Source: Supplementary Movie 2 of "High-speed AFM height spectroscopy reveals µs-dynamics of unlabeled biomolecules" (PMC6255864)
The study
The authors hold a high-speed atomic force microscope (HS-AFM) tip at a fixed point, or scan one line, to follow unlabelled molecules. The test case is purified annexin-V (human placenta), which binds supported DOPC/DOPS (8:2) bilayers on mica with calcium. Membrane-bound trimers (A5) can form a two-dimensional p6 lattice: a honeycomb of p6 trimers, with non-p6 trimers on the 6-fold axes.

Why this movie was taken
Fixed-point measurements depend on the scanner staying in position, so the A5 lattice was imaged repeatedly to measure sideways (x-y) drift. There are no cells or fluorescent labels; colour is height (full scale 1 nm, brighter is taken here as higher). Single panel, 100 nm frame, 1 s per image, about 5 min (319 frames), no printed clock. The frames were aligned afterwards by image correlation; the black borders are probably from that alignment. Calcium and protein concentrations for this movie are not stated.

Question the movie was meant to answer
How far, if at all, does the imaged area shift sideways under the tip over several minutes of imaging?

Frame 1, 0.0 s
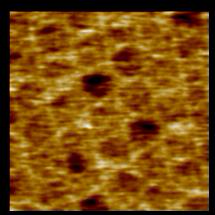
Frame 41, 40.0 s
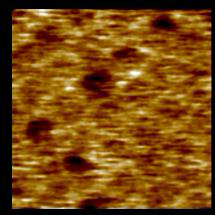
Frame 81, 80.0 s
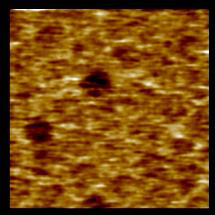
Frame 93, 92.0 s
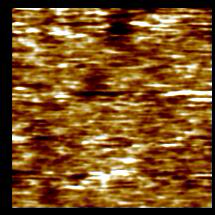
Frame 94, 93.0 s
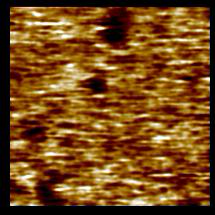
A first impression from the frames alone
A raised patch keeps returning to the same lattice location. Seen: Note 10 dismissed the raised patch at 230 s because it was gone by 232 s. Across the contact sheets, a bright patch lies at nearly the same offset from the middle opening at 27, 90, 109, 199 and 230 s, more weakly or as streaks at 0, 18, 40, 99 and 163 s, and somewhat lower at 245 s. It is not obvious at 275-318 s. A random tip fault should not return to one place over about 200 s. Inference: protein may repeatedly bind above one scaffold position, a scaffold trimer may be held too high, or the bilayer or mica may be raised there. Its loss late on, as the rings become clear, would favour something removable over fixed support roughness. The positions are by-eye estimates, and bright streaks also occur elsewhere.

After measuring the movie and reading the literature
One lattice trimer stands slightly high throughout
The bright patch that seemed to come and go is one three-protein unit of the annexin scaffold that looks slightly too high in 317 of 319 frames, so it neither visits repeatedly nor disappears at the end.

Annexin-V trimers tile the membrane as a honeycomb, and equivalent scaffold trimers should stand equally high. The first reader saw a bright patch return to one place over about 200 s and then vanish. The place is real; the return and the loss are not. What makes it high is untested: no retrace, no bare-support image and no raw heights are available.

The fitted lattice puts the patch on one 3-fold scaffold position near (106,172), and averages show a three-armed bright shape there. It exceeds the median trimer in 317 of 319 frames, the only 1 of 48 sites to do so in over 95% of frames. The mean excess is 0.164 +/- 0.005 nominal nm.

The ten frames the reader listed have the same mean excess as the rest, 0.162 against 0.164. The values form one population with little memory between frames, while the same test detects real opening and closing elsewhere and all 162 injected on/off series. That test is lenient, since 17 of 48 untouched sites also pass, which makes the failure at this site more telling. The 230 s flare is within what other trimers show: 46 stronger-than-4-sd flares occur elsewhere. The offset is the same late (0.179) as early (0.162). Contrast rose by about two thirds during the movie, which probably hid the patch by eye.

The patch follows the lattice, not the scan frame. Several results limit the claim. It is the very brightest site in only 27% of frames. Another site is higher late, the relief agrees only moderately between early and late (r=0.55-0.61), and the patch's maximum shifts by about 4 nm near 200 s. Flanks of openings change brightness, so levelling or feedback contributes at some sites; here no neighbouring axis opens, and the link to dark area in the same rows is weak (r about 0.2).

The offset halves by about 6 nm. A strained or tilted trimer, ordered lipid, or a small support bump all fit.

All six main figures, Supplementary Fig. 8 and the supplement text were checked. The movie is plotted only as drift. The nearest paper, on reproducible nanotexture in supported DOPC bilayers, makes fixed local relief ordinary; annexin papers report vacancies, non-p6 height changes and average thickening. What is left as new is one high trimer in one movie, so interest is low.

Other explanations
Repeated protein binding seen frame by frame: about 0.05. For: compact flares at 230 and 90 s. Against: no second state here although injected on/off series were detected 162 of 162 times (weak point: 17 of 48 untouched sites also pass that test, so detection is easy). The 230 s flare is 3.4 robust sd, while 46 flares >4 occur at other trimers. Permanent protein on top, or binding much faster than 1 s, is not excluded.
Feedback or line-levelling beside openings: about 0.1. For: left and right flanks of the middle opening are bright and fall from 0.127 and 0.109 early to 0.036 and 0.007 late, and (60,125) rises from 0.035 to 0.208; the site's excess correlates weakly with dark area in its rows (r=0.19, or 0.21 after 60 s). Against: that accounts for about 4% of its variance; its three neighbouring axes never open (lowest 5-frame mean -0.098, against -0.251 average for the middle opening); it outlives the early pit at (68,162).
Scanner-fixed fault: <0.05. Chance streaks: <0.01. Display contrast: probably explains the apparent loss, not the excess (inference).

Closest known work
Nearest: PMC5529180 (opened, passages): supported DOPC bilayers show spatially reproducible 10-20 nm ridges and valleys, about 0.8 nm deep, under tip pressure. Same: fixed local nanometre-scale relief on a supported DOPC-type bilayer. Differs: no annexin, and little effect in NaCl/CaCl2 buffer. Left as new: only that one annexin p6 trimer in one area is persistently high.
PMC9778525 (opened, passages): height profiles over time in annexin-V p6 crystals; variation comes from non-p6 trimers leaving. Differs: not one raised p6 trimer.
PMC6957514 (opened, passages): annexin assembly thickens the bilayer by 0.2-0.3 nm, on average, not at one site.
PMC8217563 (opened, passages): vacancies, grain boundaries and zipper-like defects; no single high trimer in passages read.
PMC13088367 (opened, passages): hydration of the annexin lattice; no such site in passages read.
PMC6255864 (source, opened): one-state p6 trimers; site differences not discussed in passages read.

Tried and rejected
First lattice fit was about 5 px off and discarded; refitted. On/off model rejected with positive controls. Excess variance looked like dynamics, but noisier sites are higher ones in general (r=0.65) and the residual is 5.1 against a residual sd of 5.6. Stage-fixed fault rejected. A check failed part-way and was completed in a check. In the injection test the shortest equal on/off case alternates regularly, so it is an artificial case. Per-trimer Movie 1 test not achieved: ring positions were listed but no trimer heights measured.

